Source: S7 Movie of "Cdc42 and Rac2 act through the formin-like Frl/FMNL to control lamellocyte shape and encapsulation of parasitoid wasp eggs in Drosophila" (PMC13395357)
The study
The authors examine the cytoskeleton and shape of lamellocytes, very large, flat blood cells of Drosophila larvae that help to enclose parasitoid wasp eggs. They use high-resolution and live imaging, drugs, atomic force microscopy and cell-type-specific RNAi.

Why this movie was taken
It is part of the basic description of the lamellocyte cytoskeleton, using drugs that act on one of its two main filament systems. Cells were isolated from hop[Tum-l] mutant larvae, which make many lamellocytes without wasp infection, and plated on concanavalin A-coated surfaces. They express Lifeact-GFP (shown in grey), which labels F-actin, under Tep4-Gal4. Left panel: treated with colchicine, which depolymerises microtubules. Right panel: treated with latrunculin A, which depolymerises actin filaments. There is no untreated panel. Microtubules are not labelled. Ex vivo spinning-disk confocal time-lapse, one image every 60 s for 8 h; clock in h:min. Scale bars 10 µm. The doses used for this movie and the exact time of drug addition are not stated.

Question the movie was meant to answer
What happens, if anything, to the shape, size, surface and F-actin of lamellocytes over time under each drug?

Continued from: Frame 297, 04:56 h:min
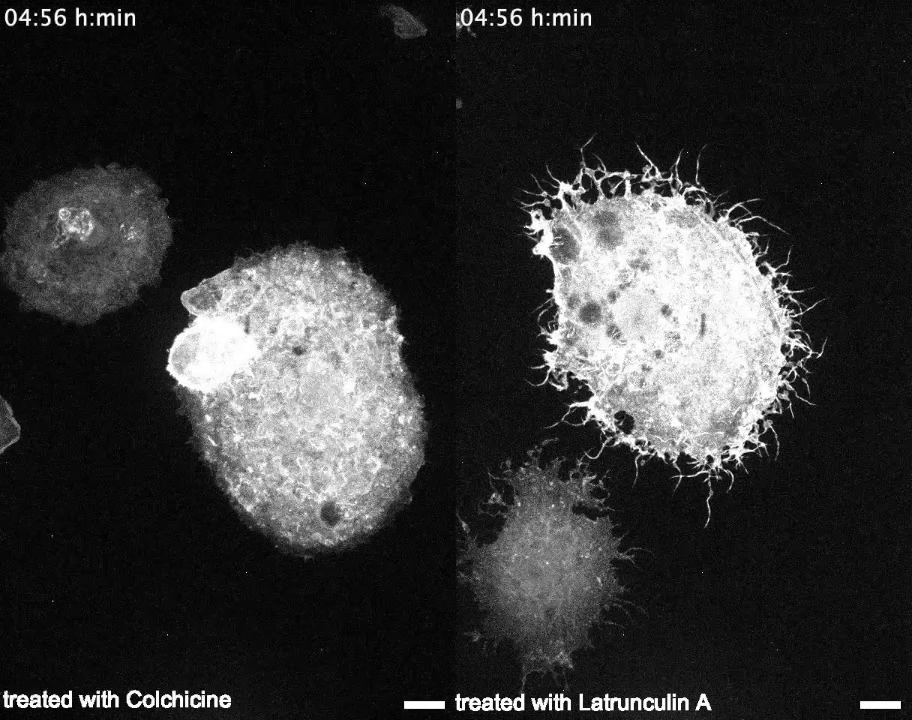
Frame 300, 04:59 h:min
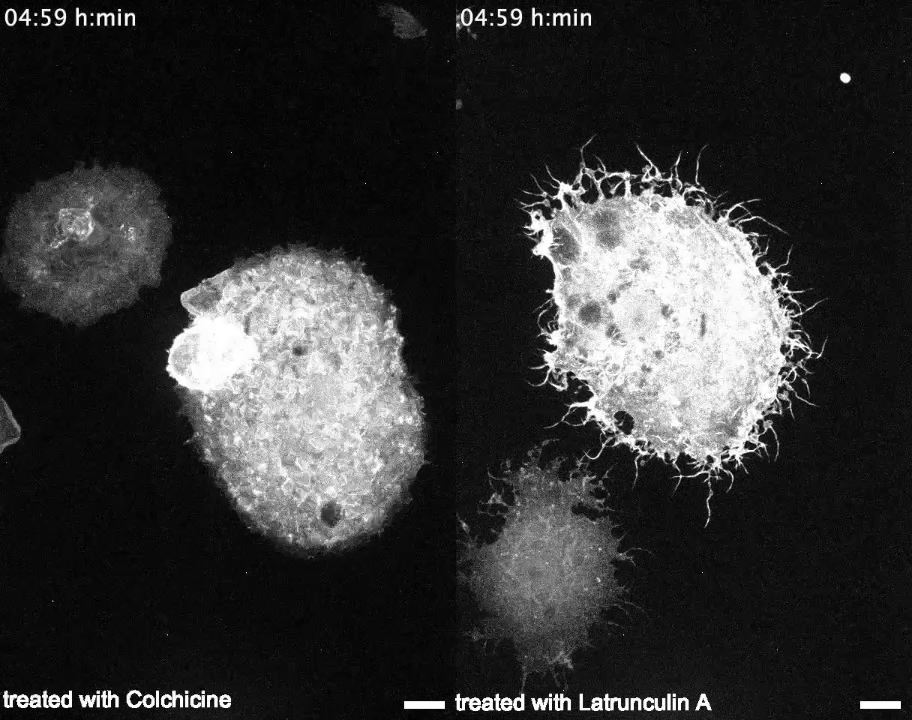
The colchicine-treated cell's lobe now looks like a raised, rounded bulge bounded by its own F-actin cortex. For two minutes the flat body, its margin and the neighbour dim and blur together, then recover by 04:59, so this is a passing focus shift rather than actin loss. The lobe's border stays sharp while the body blurs, which suggests that the lobe stands taller. With its signal no longer saturated, it shows a continuous cortical rim and a few bright internal patches around a diffuse, dimmer interior. The saturated look noted at 04:56 therefore did not mean that F-actin filled it. A cytoplasm-filled bulge whose cortex has reassembled, as in a stabilised bleb, is plausible; a folded flap is still possible. Across the body, short F-actin strands are crisp again at 04:59, though refocusing could account for that.

The latrunculin-treated cells keep their notches, fibres and dark compartments unchanged, so their remaining attachments hold over these minutes.

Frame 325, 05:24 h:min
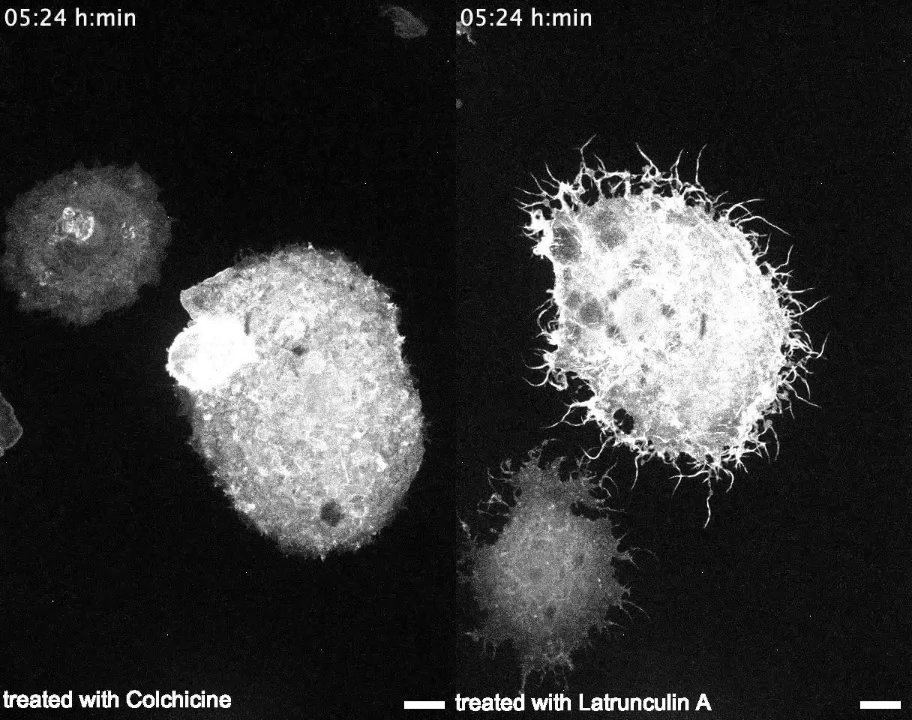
The colchicine-treated cell keeps remodelling cortical F-actin over a nearly fixed footprint, now going from coarse to fine. The short, thick strands on its surface give way over about 15 minutes to a finer, more even texture, while bright puncta and tiny spikes gather at its margin, mostly on the side away from the lobe. Ruffles probably subside there as small edge protrusions or adhesions form, though a slight focus change could add to the smoothing. The lobe regains signal by about 05:12 without widening, so its diffuse interior is not steadily clearing; more reporter or a thicker lobe are both possible. The cleft beside it and the large dark compartment at the far end persist.

The main latrunculin-treated cell holds its notches and fibres almost unchanged, so its remaining attachments still resist withdrawal. Its dimmer neighbour yields further: the gap facing the main cell deepens and its side edge draws in between fibres, while small dark compartments become visible inside. This slow, local withdrawal again fits retraction fibres.

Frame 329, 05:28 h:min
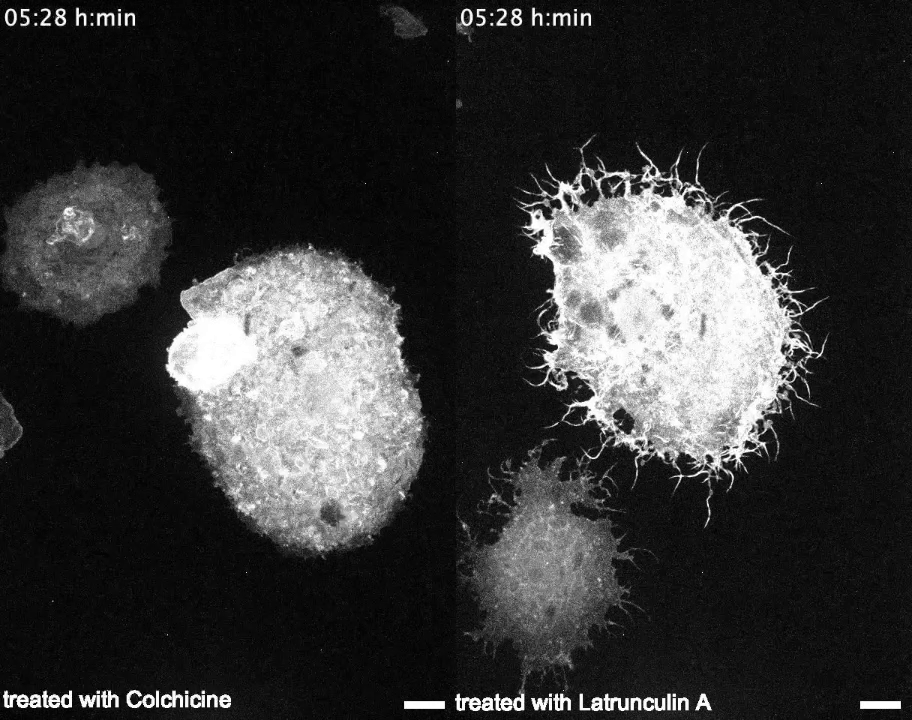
The colchicine-treated cell keeps reshuffling its surface F-actin from minute to minute without moving its margin. Short strands and small rings change shape or place, and scattered compact patches become more distinct by 05:27, particularly in the half away from the lobe. The finer texture noted at 05:24 is therefore already giving way to a coarser one, probably as small ruffles form again, though part of the gain in sharpness could be focus. The lobe, its cleft and the adjoining flap hold still, so the lobe is much more stable than the surface around it.

The latrunculin-treated cell shows almost no change over the same four minutes: its marginal fibres, notches and dark compartments stay in place. The contrast fits active actin turnover without microtubules, against slow remnants and adhesion-held fibres once monomers are sequestered, although with so few cells per drug this remains a comparison of individuals.

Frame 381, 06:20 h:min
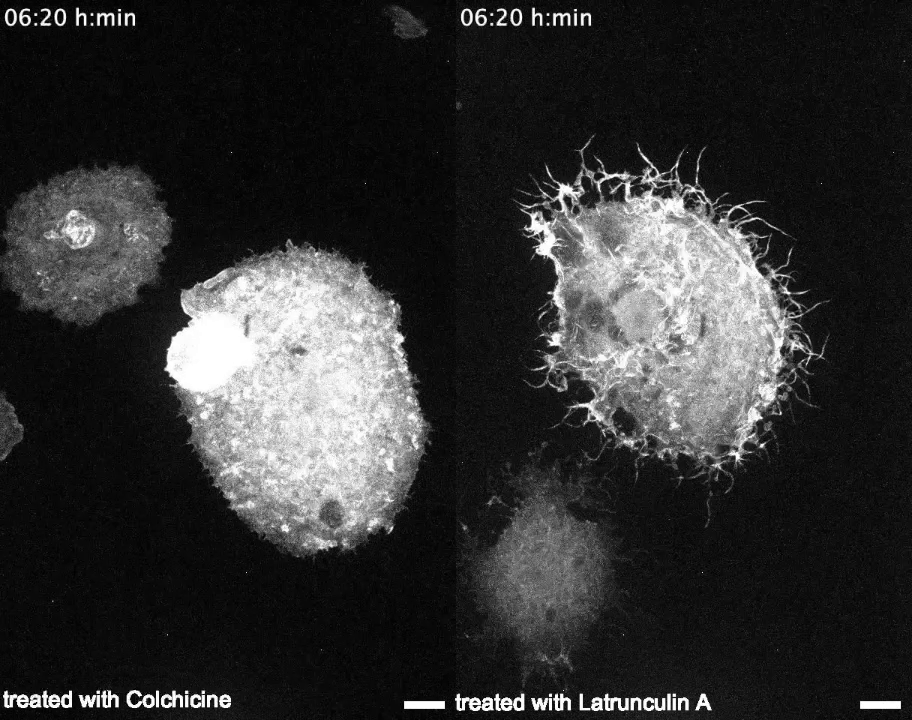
The latrunculin-treated cell still holds its notched footprint and marginal fibres, and more filamentous actin is present inside than the earlier clumps implied. Its brightness is steady until about 06:18. By 06:20 the cell body is much dimmer and the neighbour's fringe has blurred away, so this is mainly a focal shift rather than sudden actin loss. With the body no longer saturated, the nucleus stands out, about 11 µm across, with long F-actin strands and clumps beside it and a line along the far margin. A similar dim view at 03:05 showed mostly compact clumps, so filaments have probably re-formed or been drawn into strands since then, perhaps as the drug weakens; a different focal plane could contribute. The neighbour's fringe fading before its body fits fibres lying low on the substrate.

The colchicine-treated cell also keeps its outline. Its lobe rounds up slightly and saturates, while the adjoining flap gains a folded contour. F-actin patches coarsen across the surface and small spikes dot the margin, so ruffling and edge protrusion continue.

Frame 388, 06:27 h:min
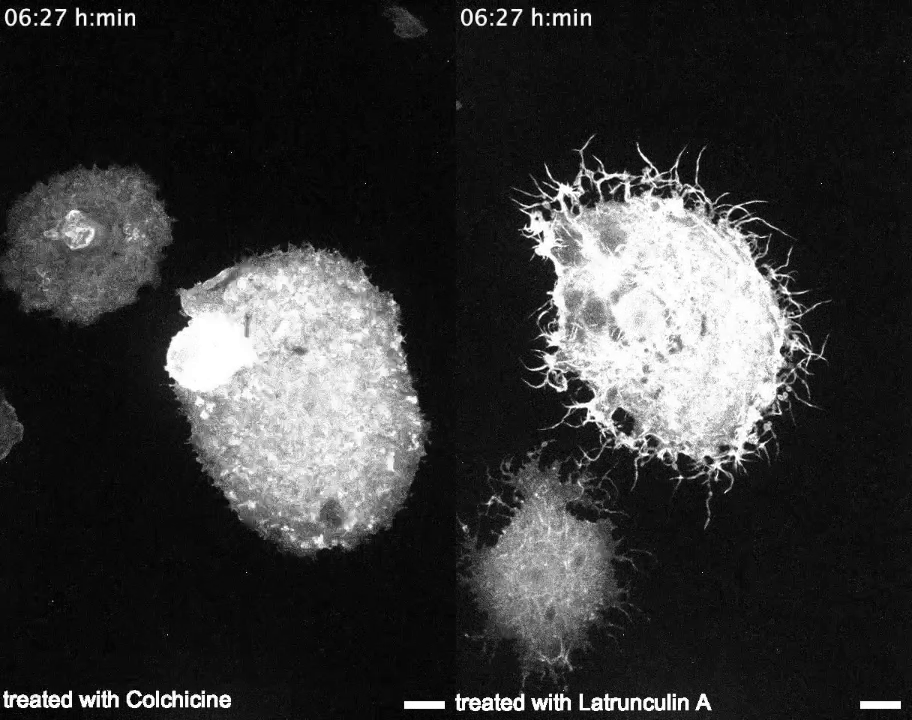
The colchicine-treated cell keeps remodelling its F-actin while its footprint holds. The flap beside the lobe, folded and rounded at 06:20, narrows to a flatter, pointed edge over these minutes, so that fold was temporary and probably ruffled back onto the cell. Small marginal patches and spikes also change. For one minute, at 06:26, the body and neighbour dim together and then recover, a focus or illumination lapse rather than actin loss. The lobe then again shows a bright cortical rim around a dimmer interior, which supports the bounded bulge inferred at 04:59. Compact patches and small rings stay distinct as the finer texture fades, perhaps because they are ruffles standing above the flat surface, or simply because they are brighter.

The latrunculin-treated cell regains its brightness at 06:21, dims again with its neighbour at 06:23 and recovers a minute later, confirming that these are lapses in focus or illumination rather than depolymerisation. At 06:23 clumps and strands again stand out beside the nucleus and along the far margin. The notches, marginal fibres and dark compartments stay put, so adhesion still holds the remaining footprint.

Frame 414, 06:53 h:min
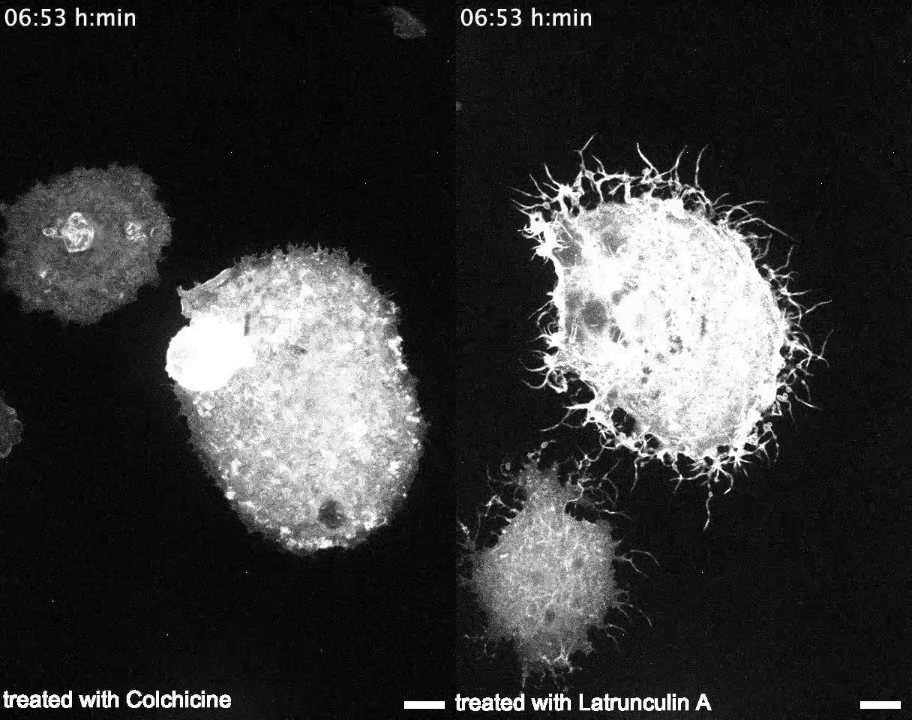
The colchicine-treated cell is again drawing its thicker body slightly inward while its thin margin stays attached. Over these 26 minutes a dim rim becomes clearer below the lobe and around the end nearest the flap, where small spikes give the edge a toothed outline. This probably repeats the earlier inward phases, with the spikes as small protrusions or attachment points. F-actin patches keep changing near the margin: separate bright spots below the lobe link by about 06:40 into a ring some 5 µm across, which is still present at 06:53, so some surface structures outlast the brief ruffling bursts. F-actin gathering around a vesicle-like body is one possible cause. The lobe, its cleft and the flap barely move.

The main latrunculin-treated cell keeps its notches and marginal fibres. Several dark compartments beside the nucleus and near the pointed corner shrink or fade, while one remains round, so vacuole swelling still looks reversible, though brighter overlying signal could hide some. The persistent fibres again suggest that adhesion holds the footprint.

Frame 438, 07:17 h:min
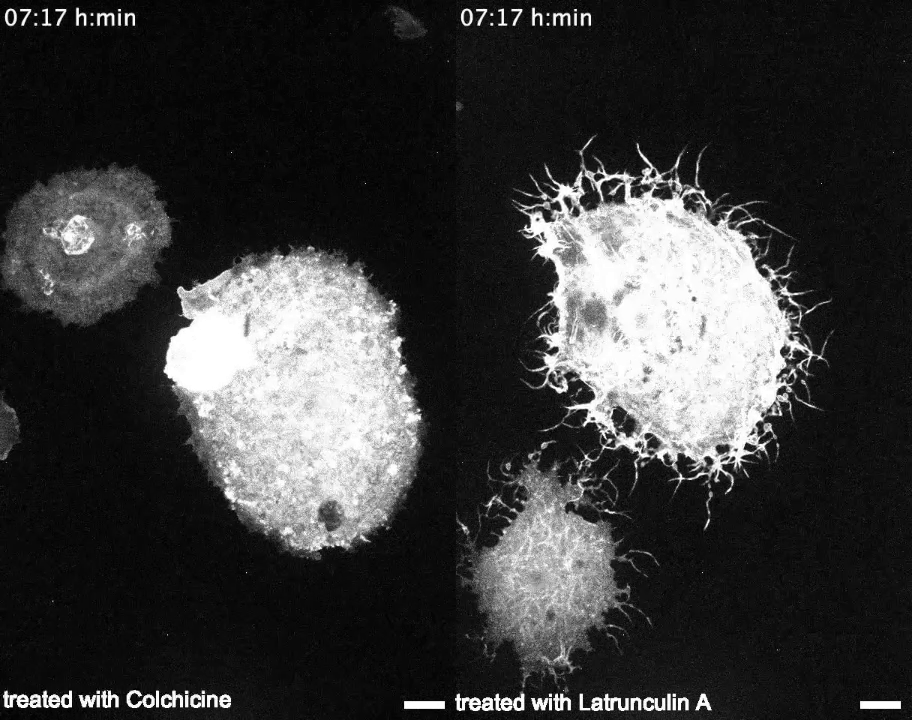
The colchicine-treated cell keeps its footprint while its surface F-actin shifts from coarse patches to a finer, more even texture. Marginal clusters shrink or disperse, especially around the end near the large dark compartment, and the toothed edge away from the lobe becomes less marked, so ruffles are probably subsiding again. The flap beside the lobe broadens slightly and gains a bright F-actin border, consistent with local re-extension or a curled edge. The lobe and its cleft stay put. From about 07:05 its neighbour develops concentric zones, with an inner body separated from a paler margin. That resembles the main cell's inward phases and suggests that such shifts are not peculiar to one cell, although actin arcs or a small focus change could produce similar bands.

The latrunculin-treated cells hold their notches, so adhesion still resists withdrawal, but one fibre on the main cell's far margin strengthens a new side branch while the fringe as a whole hardly brightens. Focus alone does not explain that, so some fibres are probably still growing, as residual filopodia might. Small dark compartments near the main cell's nucleus shrink or fade further while the round one persists, which continues to argue against steady vacuole swelling.

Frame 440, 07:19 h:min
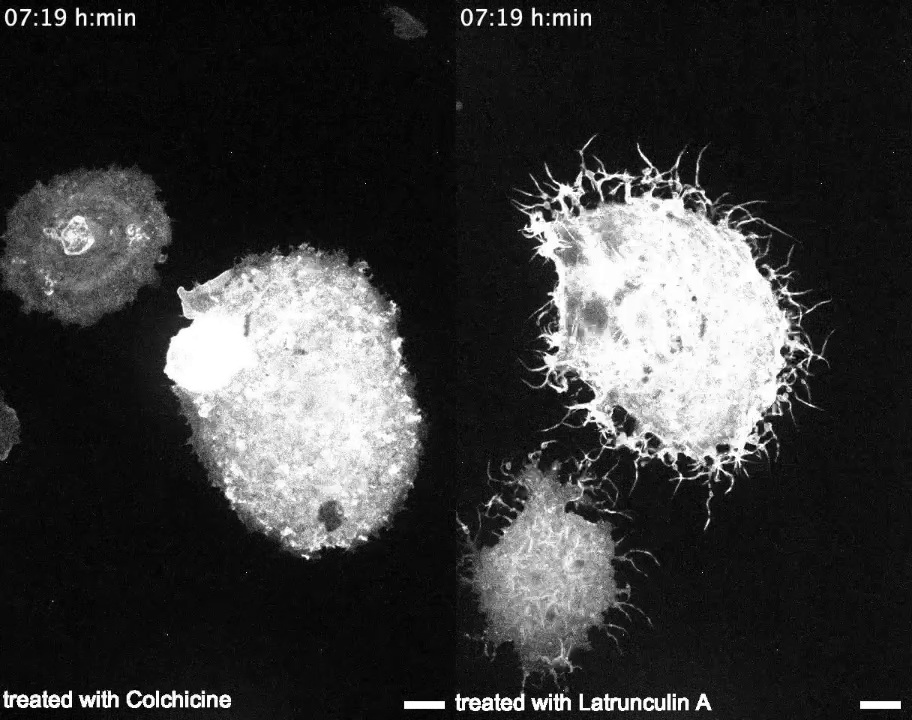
The latrunculin-treated cell does not change its architecture over these two minutes, but it gives a clearer view of where its remaining F-actin lies. The cell and its neighbour dim together at 07:18 and recover by 07:19, which points to focus or illumination rather than depolymerisation. While the signal is unsaturated, strands and clumps are concentrated beside the nucleus and along parts of the margin, whereas the broad half away from the notch shows mostly smooth, diffuse signal. That half probably holds largely unbound Lifeact-GFP or actin too fine to resolve, yet it stays flat, so dense F-actin bundles do not seem necessary to keep it spread on concanavalin A. Saturation can also hide small dark compartments, so the shrinkage reported at 07:17 is less certain.

The colchicine-treated cell keeps its lobe and flap in place while small marginal F-actin patches change shape and become slightly more distinct, consistent with continuing local ruffling.

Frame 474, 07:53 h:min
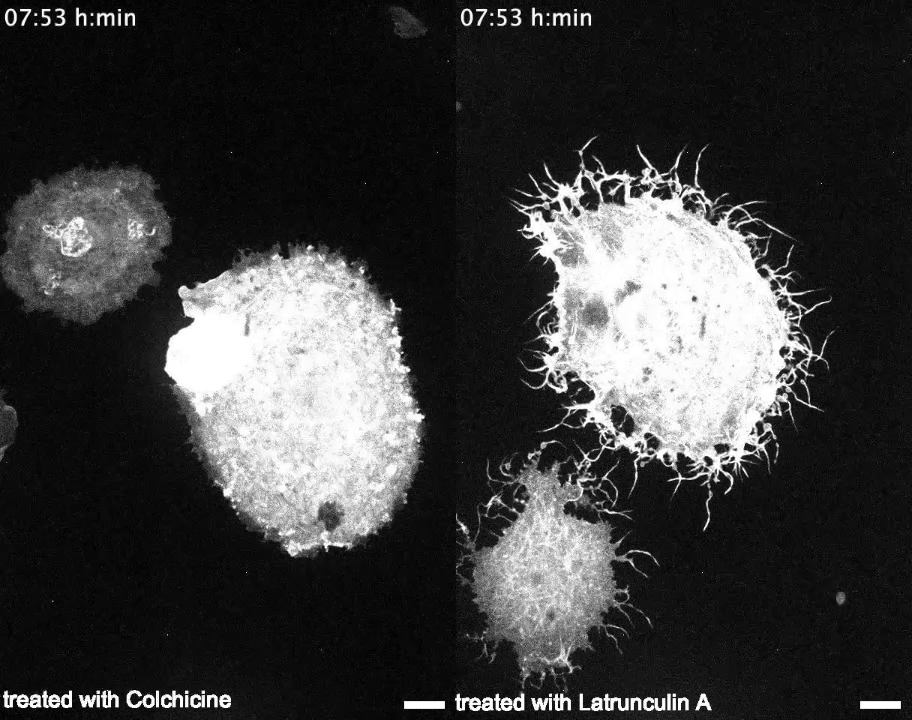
The colchicine-treated cell is again settling into a finer F-actin texture within a fixed footprint. Coarse patches along its margin mostly shrink over these 34 minutes, while the centre brightens and small teeth remain along a dim rim, clearest at the end near the flap. Ruffles are probably subsiding as the thicker body shifts slightly inward, though rising brightness also hides surface detail. The flap narrows at its base but keeps its knobbed corner, and the lobe and cleft hold. The neighbour's concentric zones become less distinct, so that pattern is also reversible, as expected of cycling rather than sustained contraction; focus could contribute.

The latrunculin-treated cells keep their notches and round dark compartment almost unchanged, so their slow withdrawal has practically stalled. The main cell's fringe is not static, however: the new side branch strengthens further and a few tips creep outward by about 1 µm, though the fringe also brightens. Nearly eight hours in, neither drug has made its main cell round up. Concanavalin A adhesion, remaining actin or the other filament system could each be holding them, and without an untreated cell the movie cannot separate these.

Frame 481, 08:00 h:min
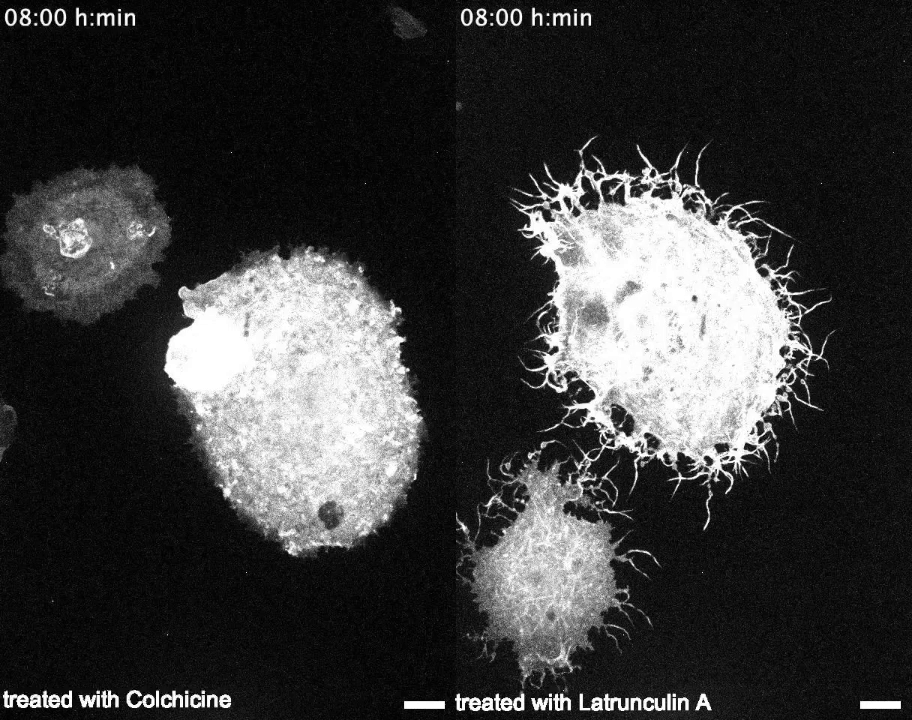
The colchicine-treated cell ends the movie still spread and still carrying discrete surface F-actin. For one minute, at 07:54, its flat body dims while its outline and lobe hold, a focus or illumination lapse that reveals many compact patches and short strands across the whole surface. The finer texture reported at 07:53 was therefore partly saturation hiding them, and the evidence for subsiding ruffles is weaker than I stated. Small marginal patches still change shape, while the lobe, cleft, flap and dark compartment stay put. The neighbour's concentric zones become clearer again at 07:54 and 08:00, too abruptly for a slow contraction cycle, so focus probably explains much of their coming and going.

The latrunculin-treated cells keep their notches, branched marginal fibres and round dark compartment, so withdrawal remains stalled. After eight hours, actin disruption has left a fibre-fringed, locally retracted edge, whereas the colchicine-treated cell keeps a nearly continuous margin and remodels its surface actin. Without untreated cells, neither outcome can be assigned wholly to its drug.

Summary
Lamellocytes must stay broad and flat to wrap a wasp egg. Actin generally supplies edge support, protrusion and tension, while microtubules brace the cell and restrain contractility.

Under latrunculin A, the main cell lost its dense F-actin meshwork and marginal bundles within about an hour. One side first bowed outward by about 10 µm (by 00:26), then retreated into a notch between 01:20 and 02:04. Scalloped edge hung between branched, F-actin-containing fibres, as expected if membrane tension pulls on a weakened margin held by adhesions. The neighbour withdrew similarly, mostly between 03:06 and 04:06. Retreat then nearly stalled and both cells stayed spread, while some fibres kept lengthening.

Under colchicine, the main cell kept a nearly constant footprint for 8 h. A thin flap filled into a lobe about 15 µm across between 01:04 and 02:04 and persisted. Surface F-actin kept shifting between strands and patches, with brief bursts at 03:52, 03:58, 04:02 and 04:09. Apparent inward-outward shifts of its thicker body were at least partly focus effects. Adhesion to concanavalin A probably helped hold both cells flat.

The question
The movie answers this partly. Under latrunculin, F-actin changes from meshwork and bundles (00:00) to clumps, diffuse signal and fringe (01:03, 03:05), with some strands later (06:20, 07:18). The margin becomes notched and fibre-fringed, but early bowing offsets later retreat, so the main cell ends near its starting size; the neighbour loses roughly a tenth of its area. Under colchicine, outline and size barely change apart from the lobe and small marginal teeth, and the surface stays rough with changing F-actin patches.

Untreated lamellocytes on concanavalin A in the study's S3 Movie also stay spread for 8 h but show no such fringe, which supports attributing it to latrunculin. They do show dark compartments and F-actin rings, so those need not be drug effects. Thus F-actin supports a smooth, continuous edge, but neither drug made these cells round up. Signal rises steadily in all four cells against a flat background, probably reporter accumulation (the S6 legend reports rising Tep4-Gal4 expression), so brightness does not measure F-actin. Few cells, unlabelled microtubules, unknown drug timing, saturation and focus shifts limit attribution, and height was not measured.

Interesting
1. Latrunculin fibres lengthen: tips lie several micrometres beyond the 00:00 margin, several reach about 2 µm farther between 05:00 and 08:00, and one gains a side branch after 06:20 while the fringe as a whole barely brightens. Retraction cannot explain this; residual filopodial growth could. Confidence: moderate for growth, low for cause. Test: a membrane marker with Lifeact, tracking tips, with washout and formin or Ena knockdown.

2. Long filaments appear beside the main latrunculin-treated nucleus at 06:20, 06:23 and 07:18, where an unsaturated view at 03:05 showed mostly clumps; the neighbour's body gains filaments by 06:10. Drug loss, resistant filaments, reporter accumulation or focal plane could contribute. Confidence: low to moderate. Test: refresh the drug, image z-stacks, and compare phalloidin with free GFP over time.

3. The colchicine-treated cell's lobe persists for about six hours with a cortical rim. Its signal rose from below to about 1.7 times that of the body by 03:06, then followed the whole cell until saturation. It could be a stabilised bleb, a fold or a local consequence of microtubule loss. Confidence: high that it persists, low for cause, since one cell shows it. Test: AFM or z-stacks with membrane, myosin and tubulin markers, untreated controls and Rho-kinase inhibition.

